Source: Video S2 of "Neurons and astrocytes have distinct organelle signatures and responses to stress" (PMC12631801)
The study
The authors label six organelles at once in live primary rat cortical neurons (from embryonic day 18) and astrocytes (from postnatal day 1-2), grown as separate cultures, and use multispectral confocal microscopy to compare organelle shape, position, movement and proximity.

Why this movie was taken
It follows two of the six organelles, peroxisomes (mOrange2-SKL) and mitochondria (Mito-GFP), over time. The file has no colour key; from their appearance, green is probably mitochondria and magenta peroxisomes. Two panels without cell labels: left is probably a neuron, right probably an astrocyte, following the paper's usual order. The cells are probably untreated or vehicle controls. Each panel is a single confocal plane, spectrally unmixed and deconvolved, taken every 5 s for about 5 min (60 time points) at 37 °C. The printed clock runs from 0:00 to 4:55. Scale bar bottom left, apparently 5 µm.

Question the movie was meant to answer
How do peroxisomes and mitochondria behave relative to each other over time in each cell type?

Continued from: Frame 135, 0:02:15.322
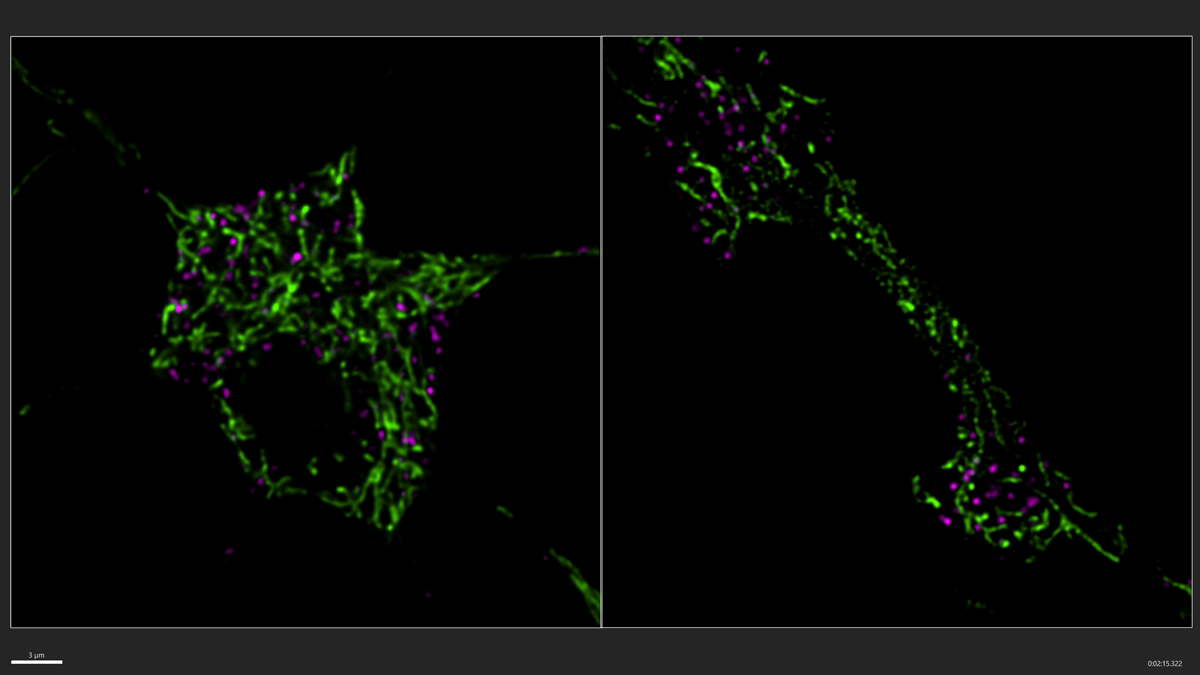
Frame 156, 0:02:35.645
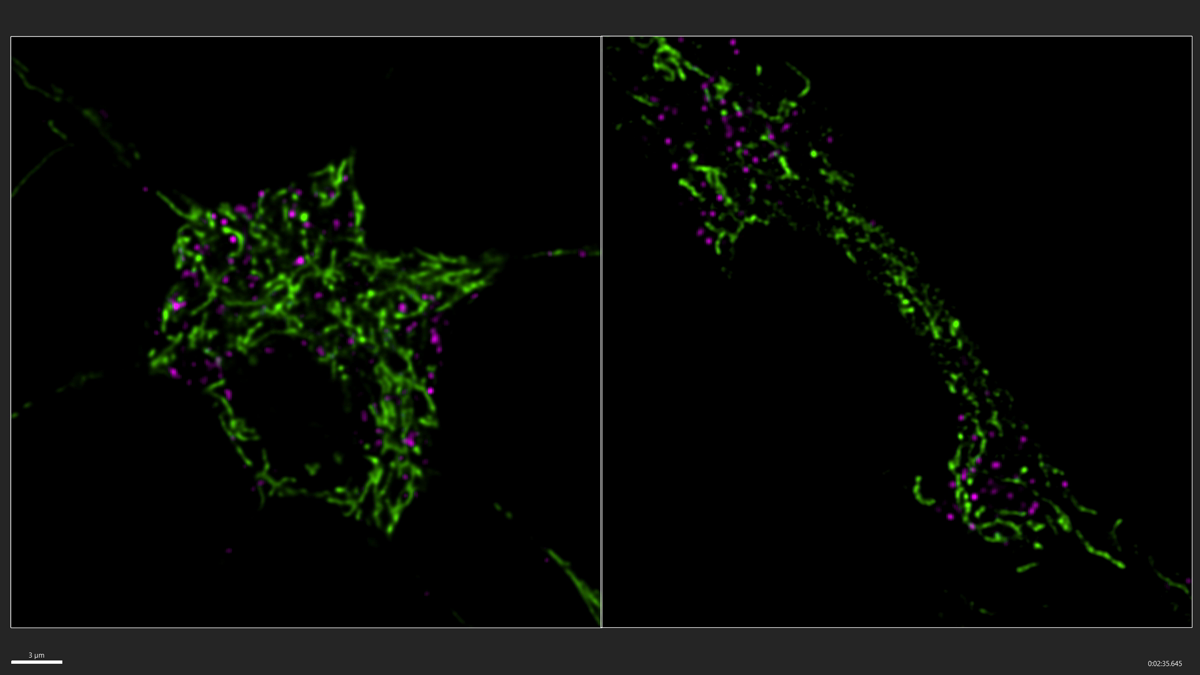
The probable astrocyte's mitochondria again pull away from a peroxisome they had approached, supporting repeated encounters over stable attachment. At the side projection, the mitochondrion that had stretched inward recoils into a hook by about 2:25 and stays curled. Its former partner peroxisome shifts only slightly, so the approach did not lead to lasting contact. At the upper region's lower margin, the peroxisome at the protruding mitochondrion's tip dims over the first 10 s and is then hard to find. With no visible track, focus loss is more likely than transport, so that pair can no longer be followed. Beyond the lower region, the mitochondrion in the process extends further, to a straight rod about 4 µm long by 2:30, and holds there with no peroxisome along it. Elsewhere, a straight mitochondrion on the upper region's outer side curls into a hook with no peroxisome evident in the bend, so bending does not require a partner.

Near the neuron, mitochondrial segments appear several micrometres closer to the soma than the inward-moving one, all between about 2:22 and 2:25. Such sudden appearance suggests that the process shifted into focus, which weakens the earlier transport reading. The brightest upper-soma peroxisomes remain in place.

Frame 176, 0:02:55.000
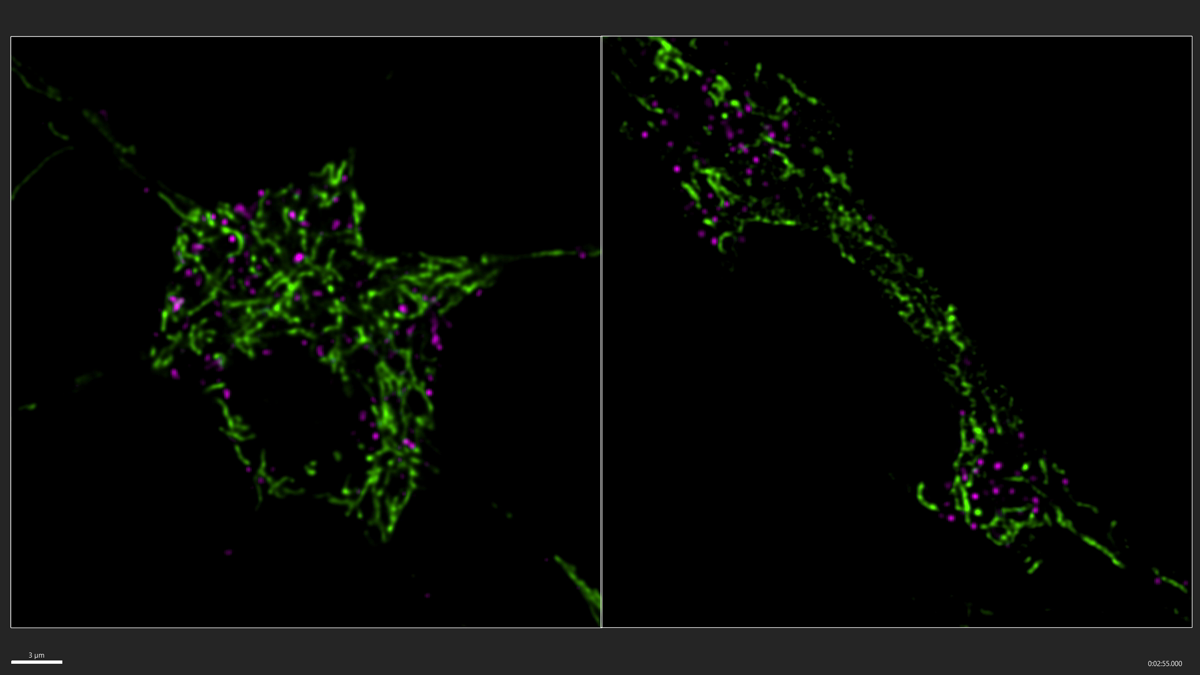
The probable astrocyte lines up mitochondria along its concave margin between the upper region and the bridge. Short, bent pieces there give way over about 20 s to a nearly continuous straight line reaching the neck. Extension or alignment along microtubules fits, though tilting into the plane could also join the pieces visually. The outer hook curls more tightly by about 2:45, then is nearly straight by 2:55, so its bending is reversible. At the side projection, the mitochondrion's lower end again nears its former partner peroxisome, another approach without clear contact. The few faint peroxisomes in the bridge hold position while mitochondria shift around them.

Near the neuron, a mitochondrion left of the soma lies roughly 1 µm further inward by about 2:45 than at 2:42, while a segment closer to the soma shifts little. That relative movement makes transport plausible again, though defocus could mimic it. Mitochondrial signal in the right-hand neurite becomes continuous beside a peroxisome that stays put, as do the brightest upper-soma peroxisomes.

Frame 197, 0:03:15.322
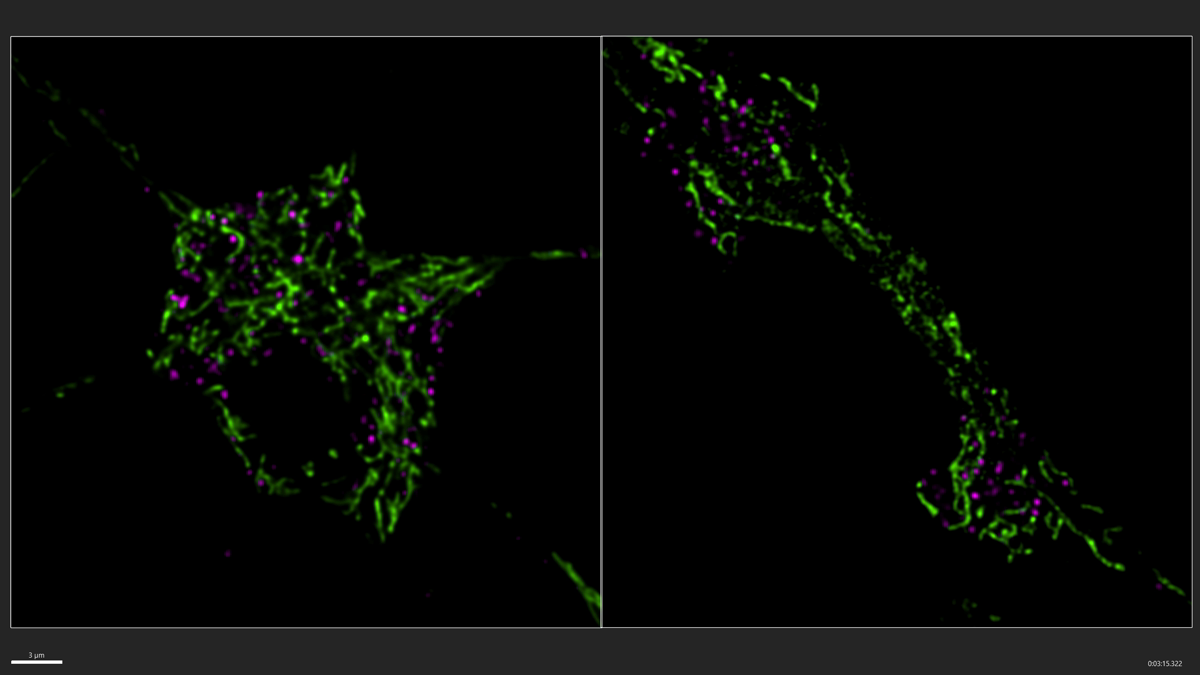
The probable astrocyte now keeps some mitochondria aligned. The line along its concave margin lasts the full 20 s and reaches the neck by about 3:05, which favours alignment along a cytoskeletal track over a passing tilt. In the lower region, strands separate by about 3:01 into a long, persistent loop with peroxisomes inside; shared space could explain this without tethering. The outer rod curls into a hook again. At the side projection, the former partner peroxisome dims by 3:10 but a faint punctum remains within about half a micrometre of its place, so it has probably slipped partly out of focus rather than left. The long loop's lower end reaches it at 3:10–3:15, while its old mitochondrial partner stays nearly 1 µm away, so one peroxisome can meet different mitochondria in turn.

Near the neuron, a mitochondrial spot left of the soma appears about 2 µm further inward between 3:01 and 3:05, then stays. A fast run and pause along microtubules fits, though another segment coming into focus could mimic it. Mitochondrial signal at the right-hand neurite's base breaks by 3:05, while the neurite's peroxisome and the brightest soma peroxisomes hold position.

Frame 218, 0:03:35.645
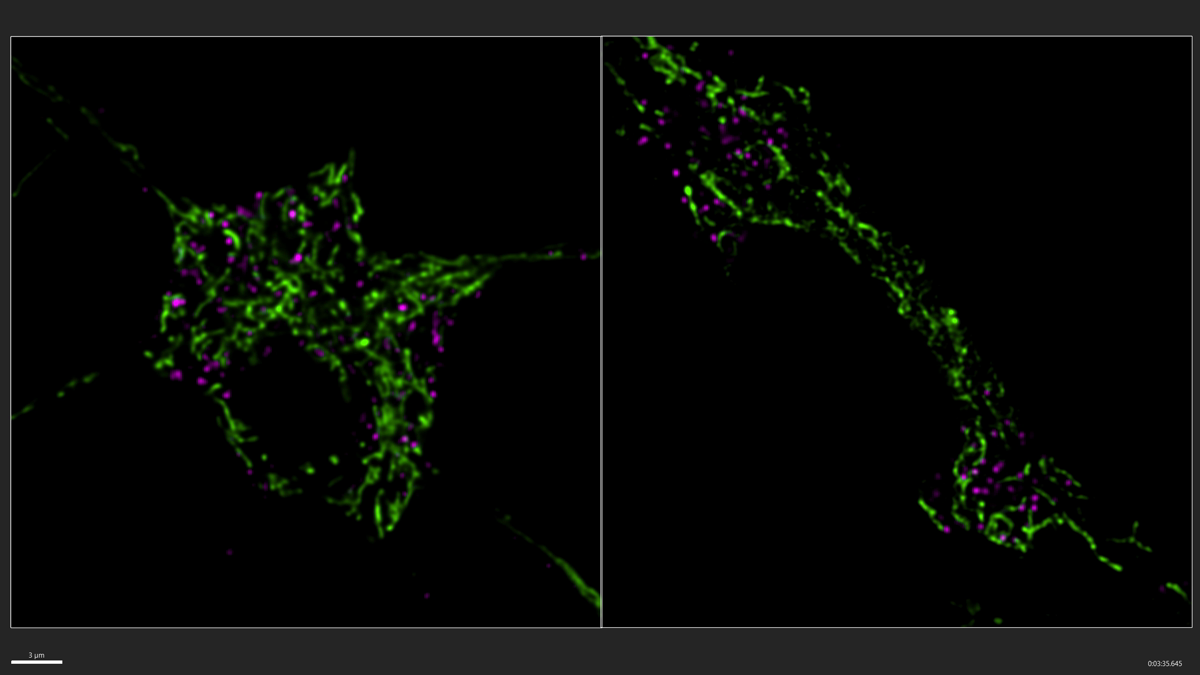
The probable astrocyte re-forms a contact that had been broken for over two minutes. At the side projection, the former partner peroxisome brightens again in place by 3:25, and at 3:30 the mitochondrial rod extends a thin inner end that reaches it by 3:35. Its position makes it very probably the same peroxisome, so the pair behaves as a releasable, repeatable contact or as two organelles sharing a narrow space.

In the lower region, the long loop opens at its lower end by about 3:22, then its strands break into shorter pieces; unfolding, fission or defocus could explain this, so the peroxisomes inside were not stably enclosed. Nearby, a partial mitochondrial ring closes by 3:22 and keeps its rounded form, with peroxisomal signal inside or at its edge late on. The concave-margin line survives, though fainter near the neck, so track alignment still fits. Beside the upper region's margin, a rod develops a bulbous end from about 3:25, from local swelling or a folded tip.

Near the neuron, mitochondrial signal fills in along the left process by 3:25, and the lower-right process gains signal later. Focus changes could explain both, which weakens the earlier fast-run reading. The right neurite's mitochondrial gap closes, reopens and closes again, also favouring focus. The brightest upper-soma peroxisomes stay put.

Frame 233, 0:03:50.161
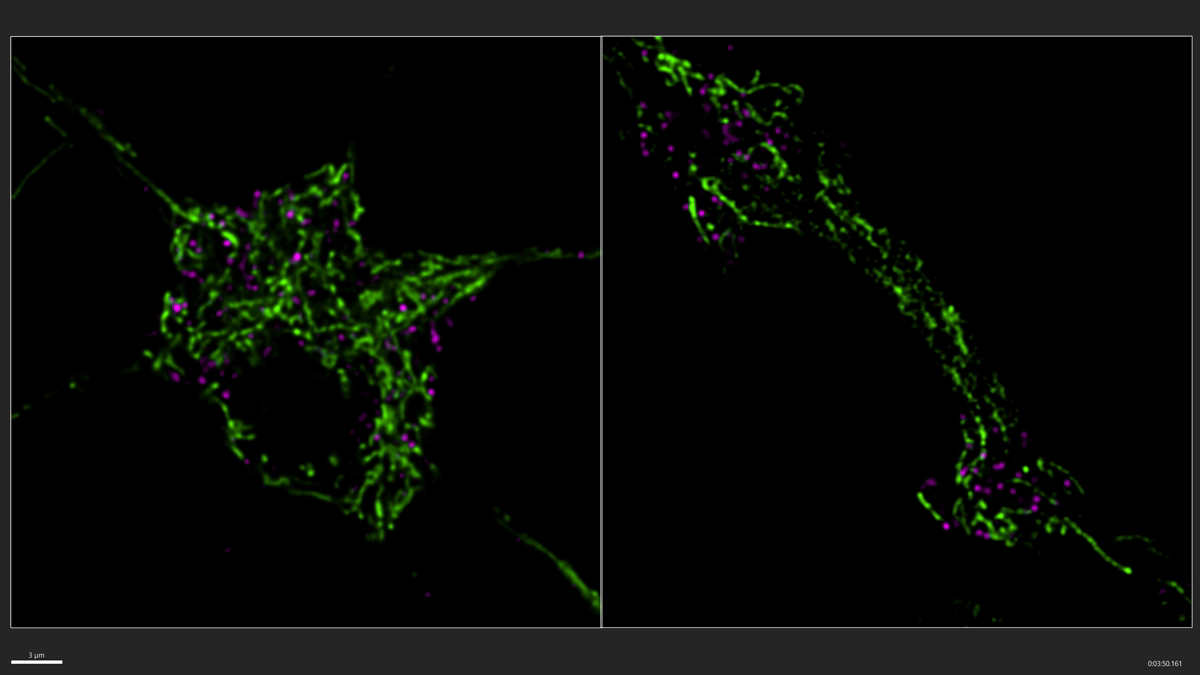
The probable astrocyte keeps unfolding some mitochondria while others bend. At the side projection, the rod stays extended onto its former partner peroxisome to about 3:45 and begins to draw back by 3:50. This renewed contact lasts roughly 15–20 s, which fits a releasable tether or shared confinement better than a permanent link. Beyond its lower region, a mitochondrion runs out along the process: it is kinked at about 3:40, then straighter from 3:45. Pulling by motors or slack being taken up would fit. The bulbous end beside the upper region's margin becomes a slender rod, so a folded tip now looks likelier than lasting swelling. The lower ring stays clear to about 3:45 but is no longer distinct at 3:50. The concave-margin line loses its reach to the neck, so that alignment was not stable.

In the probable neuron, a thin mitochondrial strand appears below the nucleus at about 3:40 and strengthens in place, which favours a tubule entering focus over transport. Mitochondrial signal rises in the upper-left process but falls in the lower-left one, so a tilt is plausible. The peroxisome streak along the soma's right side and the brightest upper-soma puncta stay put.

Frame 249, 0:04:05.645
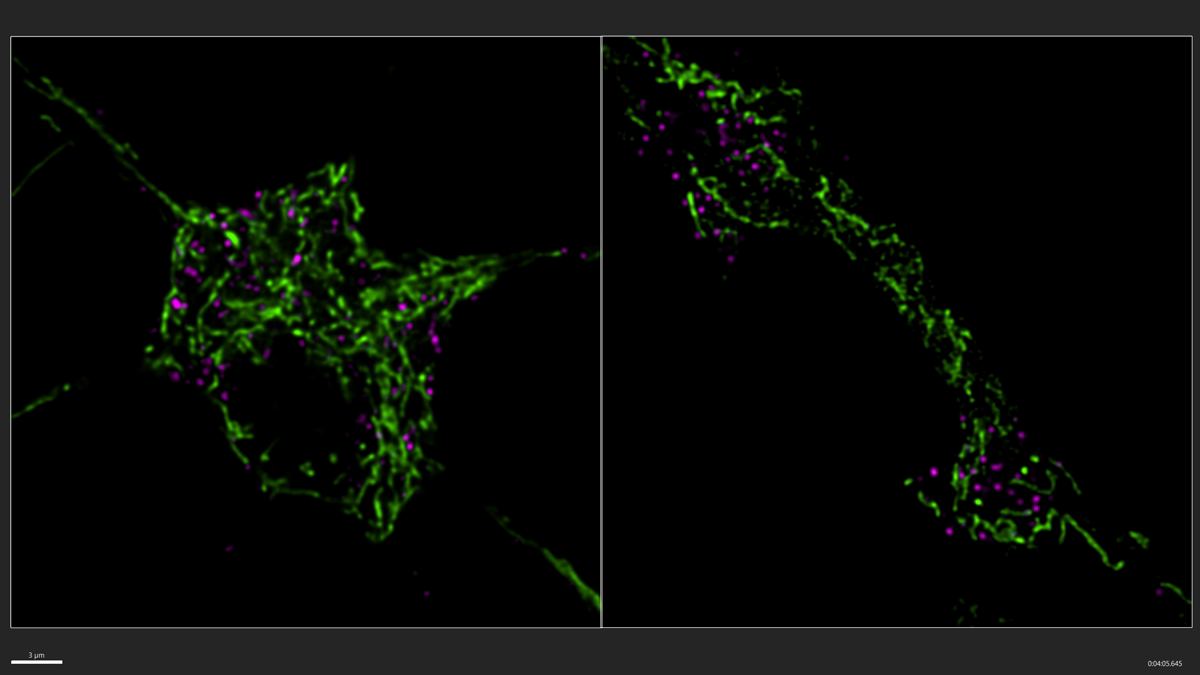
A peroxisome in the probable neuron's right neurite now moves along a mitochondrion and stops at its end. It overlapped that mitochondrion earlier; between 3:55 and 4:05 it travels about 1.1 µm away from the soma, roughly 0.1 µm/s, while the mitochondrion stays in place. It then sits against the mitochondrion's outer end, about 1 µm short of the neurite's stationary peroxisome. Microtubule transport or confined diffusion could move it, and docking at the tip is possible. Mitochondrial signal fills the lower-left process by 4:00, and the brightest upper-soma peroxisomes remain confined.

The probable astrocyte loosens its bridge mitochondria from long, lengthwise strands into looped, uneven clusters. A continuous stretch remains at the upper neck, so this is local buckling, tilt or fission. Beyond the lower region, the mitochondrion that had straightened bends at its outer end by 3:55 and stays bent. The ring near the lower margin is distinct again from 3:55, suggesting it was briefly out of focus, although re-curling is possible. At the side projection, the rod breaks up, then reads as a curved rod nearly 1 µm or more from its partner peroxisome, which hardly moves. Again the contact releases as the mitochondrion reshapes. Below the upper region, a peroxisome brightens in place, which favours focus over arrival.

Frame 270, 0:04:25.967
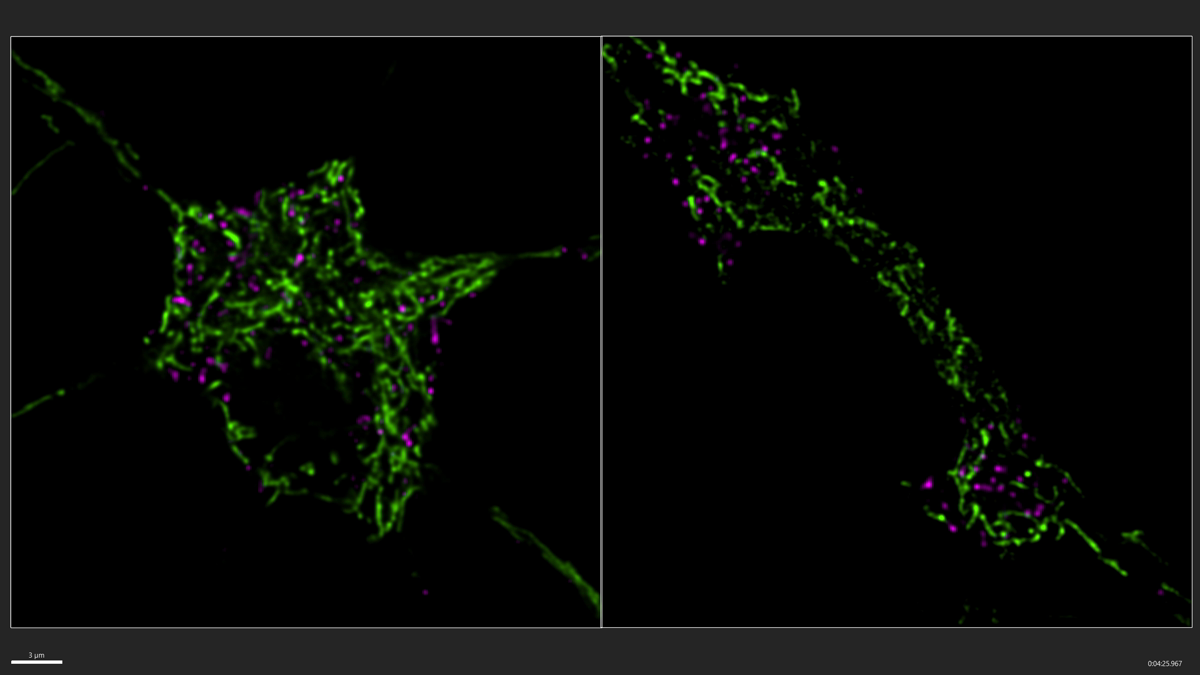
The probable astrocyte keeps folding and extending its mitochondria, and some return to places they occupied before. In the upper region, a fairly straight mitochondrion folds into a hook by about 4:12 and is again hooked at 4:25. At the lower margin, a mitochondrion projects again by about 4:15, beside peroxisomal signal at the end, so this narrow space is probably a repeatedly used track. Below the lower region, the mitochondrion in the process looks broken at 4:15, continuous at 4:23 and broken again, favouring focus or beading over lasting fission. In the bridge, looped clusters give way to shorter lengthwise pieces. At the side projection, the rod comes back to about 0.6 µm from its old partner without clear contact, and a second bright peroxisome beside the projection drifts roughly 0.8 µm, so confinement there is not absolute.

In the probable neuron, the peroxisome in the right neurite stays against the mitochondrion's end for the whole interval, which favours docking or a shared stopping place over a passing encounter. A small side branch persists beneath the nucleus from 4:12, from outgrowth or entry into focus. The left-edge peroxisome patch lengthens, through elongation or separation of neighbours, while the brightest upper-soma peroxisome stays put.

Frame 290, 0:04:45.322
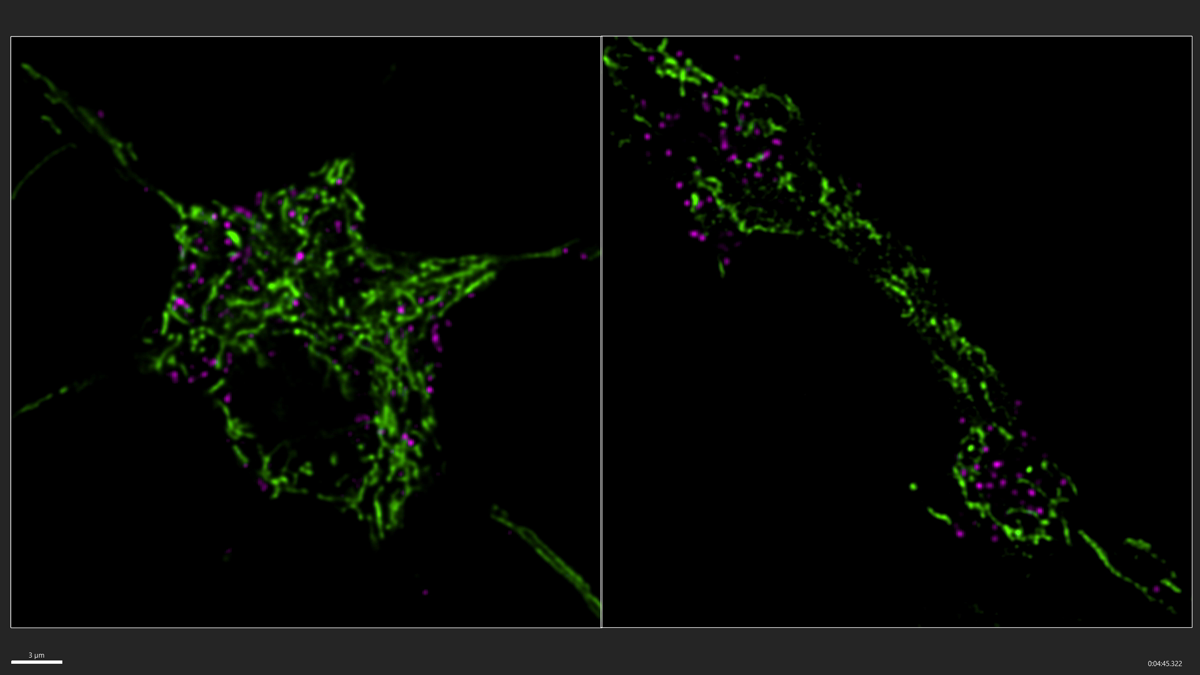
The probable astrocyte keeps curling and uncurling its mitochondria, again without obvious guidance from peroxisomes. Near its lower margin, a mitochondrion forms a ring by about 4:32 that is compact at 4:35 and 4:42 and opened or tilted by 4:45. No peroxisome is clear inside at its tightest, so curling does not need an enclosed partner. Beside the side projection, the peroxisome that had drifted resolves into two fainter puncta by 4:32 and is lost by 4:45, probably through defocus, while the nearby mitochondrial fragment becomes a round spot, from compaction or an end-on view. The rod's first partner peroxisome stays bright but about 0.8–1 µm away. Bridge mitochondria partly realign lengthwise. The mitochondrion below the upper region remains beside a peroxisome, so that encounter may now have lasted about 30 s.

In the probable neuron, the peroxisome at the right neurite's mitochondrial tip is still there after about 40 s. The streak on the soma's right side resolves into separate puncta, making aligned neighbours likelier than an elongated peroxisome. In the upper-left process, a resident peroxisome that had dimmed around 4:25 brightens again in place by 4:35, which favours focus. The brightest upper-soma peroxisome remains confined.

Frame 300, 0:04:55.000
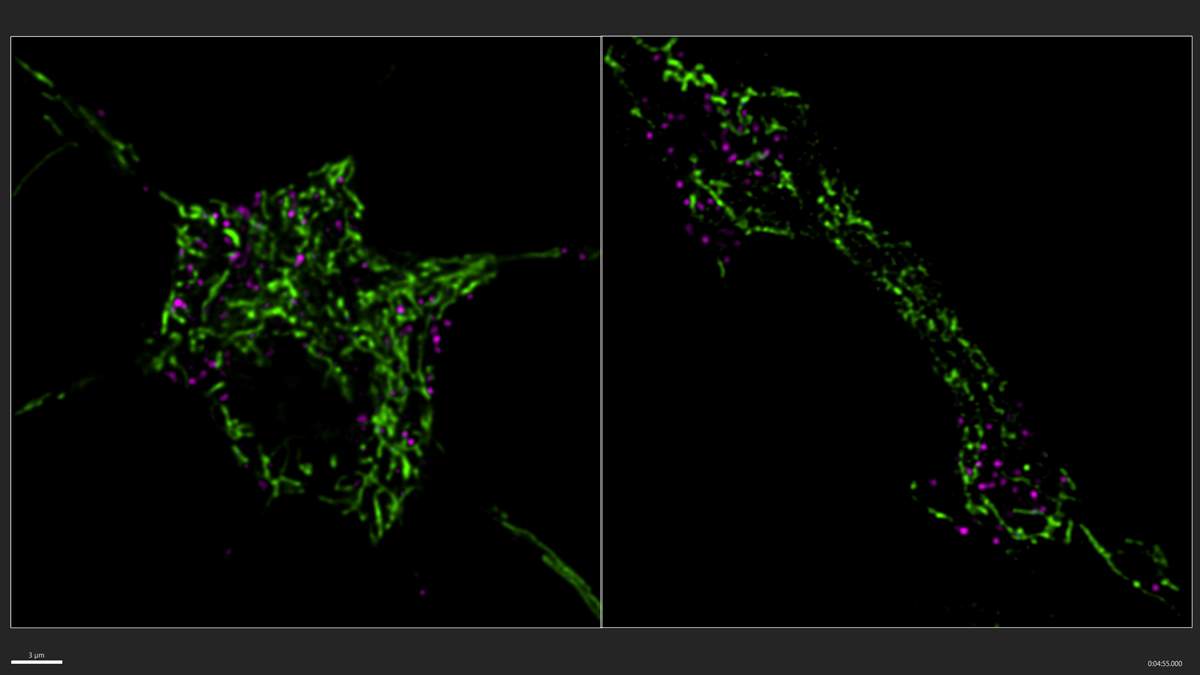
The probable astrocyte ends the movie still reshaping its mitochondria. In its upper region, a curved outer tubule straightens near the margin by 4:55, and bent pieces on the concave side read as a straighter diagonal strand, from uncurling or tilt. Near the lower margin, the opened ring gives way to a longer strand curving along the edge. The mitochondrion below the upper region remains beside a peroxisome, an association now about 40 s long that tethering or confinement could explain. At the side projection, the rod lies about 1 µm from its repeated partner, which is still bright. The round mitochondrial spot further out fades by 4:50, and a faint peroxisome is visible nearby at 4:55, consistent with earlier defocus, though its identity is uncertain.

In the probable neuron, mitochondria at the upper tip change from loops to a tapered bundle by 4:55, while the brightest soma peroxisomes stay put. In the right neurite, a peroxisome and a mitochondrial end remain side by side after 50 s. Overall, mitochondria reshape in both cells around peroxisomes that mostly stay local. Contacts often release and recur, but overlap cannot exclude reversible tethers.

